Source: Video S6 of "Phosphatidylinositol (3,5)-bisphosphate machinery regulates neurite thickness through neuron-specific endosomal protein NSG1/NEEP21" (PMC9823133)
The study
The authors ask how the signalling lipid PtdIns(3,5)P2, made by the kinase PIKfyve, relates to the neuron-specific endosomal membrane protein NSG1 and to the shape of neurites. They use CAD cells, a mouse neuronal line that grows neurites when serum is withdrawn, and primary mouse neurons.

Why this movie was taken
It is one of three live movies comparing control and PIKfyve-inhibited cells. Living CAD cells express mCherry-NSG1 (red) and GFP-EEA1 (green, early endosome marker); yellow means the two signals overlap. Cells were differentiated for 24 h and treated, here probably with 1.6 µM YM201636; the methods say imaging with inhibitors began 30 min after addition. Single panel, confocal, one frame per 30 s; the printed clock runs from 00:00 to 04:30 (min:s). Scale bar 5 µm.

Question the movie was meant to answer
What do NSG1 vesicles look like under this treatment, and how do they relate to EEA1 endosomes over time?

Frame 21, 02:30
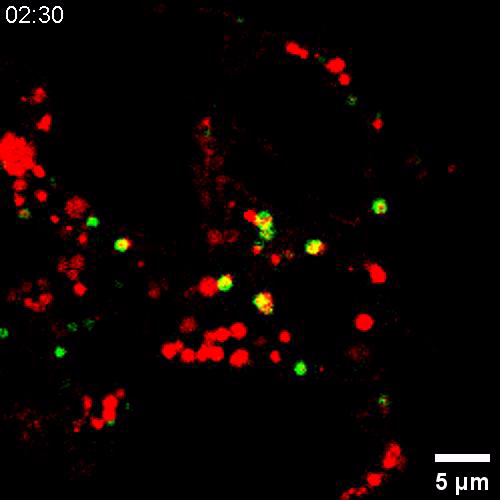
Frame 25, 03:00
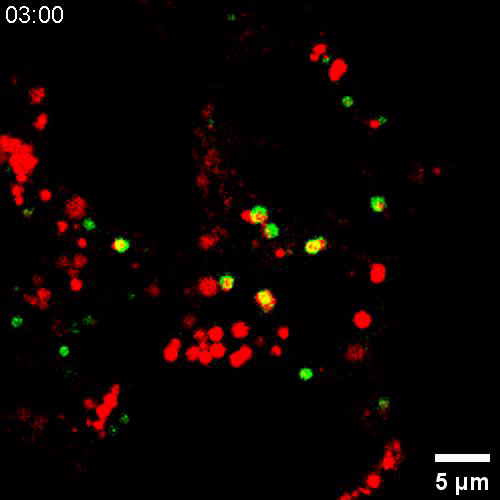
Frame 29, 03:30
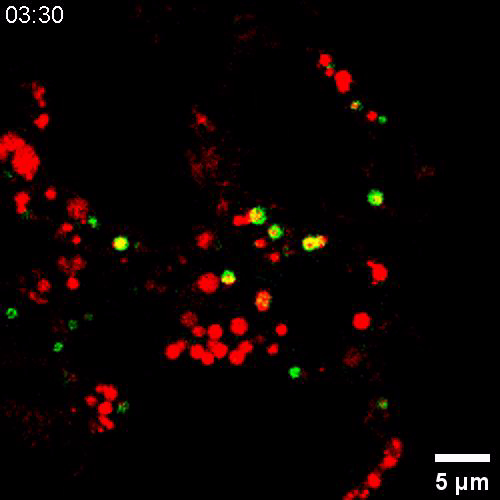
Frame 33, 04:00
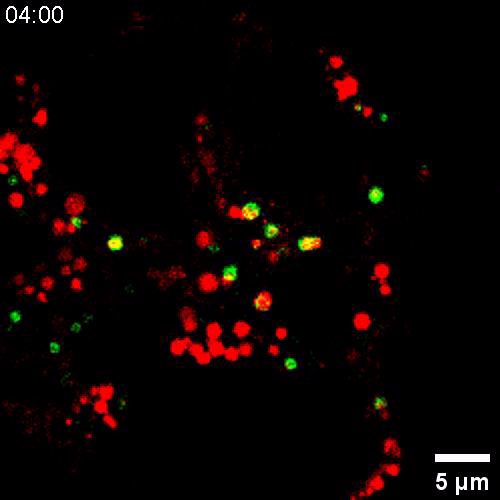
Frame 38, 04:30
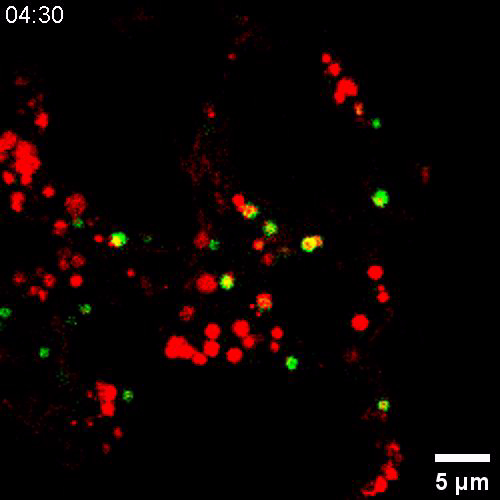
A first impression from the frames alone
One mixed endosome loses most of its EEA1 in a single interval but keeps its NSG1. Seen: this compartment overlaps strongly with EEA1 until 03:00. By 03:30 it is mainly NSG1 with faint EEA1 specks, and it stays that way to 04:30. The notes measured about 14% of EEA1 and nearly 80% of NSG1 left at the end. Mixed endosomes nearby stay bright in EEA1, so general bleaching is unlikely. Known: EEA1 leaves early endosomes as Rab5 activity and PtdIns3P fall during maturation. Inference: a switch-like early-to-late conversion may still occur on a cargo-loaded endosome while PIKfyve is probably blocked. That would put the block after EEA1 release. Main alternative: an EEA1-rich partner, which formed a separate end earlier, left the focal plane.

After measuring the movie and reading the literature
One mixed endosome suddenly loses most EEA1
In one cell probably treated with a PIKfyve blocker, one body carrying the neuronal protein NSG1 and the early-endosome protein EEA1 lost about 60% of its EEA1 signal within 30 seconds and kept most of its NSG1, but the movie cannot tell whether EEA1 came off the body or an EEA1-rich neighbour moved out of view.

What cannot be tested comes first: there is no z-stack, no faster sampling, no Rab or lipid probe and no usable control rate. The cause of this event therefore stays open. What is seen is one event in one body of one cell.

EEA1 marks early endosomes through Rab5 and the lipid PtdIns3P. The source paper reports that blocking PIKfyve raises the overlap of NSG1 with EEA1 and reads this as delayed transport. The first reader noticed a mixed body that seemed to escape.

The loss is real. In ten distinct images its EEA1 runs 195, 173, 166, 169, 166, 153, 142, then 56, 56, 39, while NSG1 stays at 178-219. Four tracked neighbours hold or rise over the same interval and whole-field green falls 5%, so bleaching and a field-wide focus jump are out. It is the largest EEA1 loss among 56 matched object-intervals. It is not purely one step: EEA1 had already fallen by 27-41%.

Two explanations remain almost level. In the first, an EEA1-rich part of a compound body separates or moves out of plane. The body shows two EEA1 rings early, a one-sided bright EEA1 lobe at 03:00, and loses a red bulge and 17% of its red area at the step. Near-clipped red could hide the loss of a partner. In the second, EEA1 comes off the whole body. When the images are aligned on red, EEA1 falls in every zone, including pixels at least five from the bright lobe (52 to 14), which a surviving partner should not show; part of this test depends on the alignment. The dim part was also not a stable domain earlier, a thin EEA1 ring persists and no bright green partner appears nearby. I lean to the first by a small margin, 0.48 to 0.42. Focus can mislead here: another body's EEA1 fell from 87 to 17 and returned to 73.

No repeat was found: none among 11 matched intervals with apilimod, and the DMSO movie is not trackable. The proposal that PIKfyve acts after EEA1 release is not supported by one ambiguous event.

The paper does not describe it in the text or in Figs 5, S2 and S7. The nearest known work is the HeLa EEA1 cycle, where two-domain hybrid endosomes segregate into EEA1 and cargo vesicles. NSG1 flow from EEA1 to Rab7 compartments is known, as is normal Rab5 release without PIKfyve in Dictyostelium. What is left as new is only this instance with NSG1 under probable YM201636.

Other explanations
1) EEA1 comes off the whole body, as in early-to-late conversion, ~0.42. FOR: EEA1 falls in every zone; residual thin EEA1 ring round the NSG1 body at 04:00; no recovery in 3 images; no visible partner; prior decline. AGAINST: compound shape, red outline change in the same interval, dependence of part of the zone test on alignment, zone values mixed by blur and rotation, 1 event, no Rab or lipid probe, 30-s sampling cannot show a switch.
2) Defocus or rotation of one polarised body, ~0.1. FOR: another body dips reversibly and more in green than red. AGAINST: target red stays bright; no recovery by 04:30.
3) Bleaching, display change, repeated or spliced frame: excluded.
Not supported: that the PIKfyve block lies after EEA1 release. It would rest on 1 ambiguous event, inhibition not measured in this cell, 0 usable control events.

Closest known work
Nearest, PMC7194439 (opened by passages): live EEA1-GFP with EGF in HeLa; two-domain hybrid endosomes from which cargo vesicles segregate, weighed against EEA1 dissociation. Same: a mixed body ends as cargo body with little EEA1. Differs: no NSG1, no PIKfyve inhibitor, separation is seen.
PMC8635980 (passages): single enlarged endosomes convert Rab5 to Rab7; the PtdIns3P probe falls shortly after.
PMC5585371 (passages): NSG1 passes through EEA1/Rab5 to Rab7 endosomes and lysosomes.
PMC3767827 (passages): YM201636 or PIKfyve knockdown raises cargo-EEA1 overlap, fixed cells.
PMC13143211 (passages): PIKfyve-null Dictyostelium phagosomes acquire and recycle Rab5 normally but gain almost no Rab7.
PMC6150535 (passages): YM201636 raises PtdIns3P ~1.6-fold, which argues for EEA1 retention.
PMC10397212 (passages): APPL1-to-EEA1 conversion, an earlier step.
Left as new: only this one NSG1/EEA1 event under probable YM201636.

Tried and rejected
A 14-px tracker slid onto neighbours (round_, top); tighter windows used in a check, where 'top' and 'upper' still merge and were ignored. S7 'ringleft' looked as if it turned from yellow to red, but its ring persists (its green falls 121 to 77 before a neighbour enters the window), so not counted. S5 drops rejected for insecure identity. My first reading (partner loss ~0.6) was lowered after the zone test. A check failed (missing module).

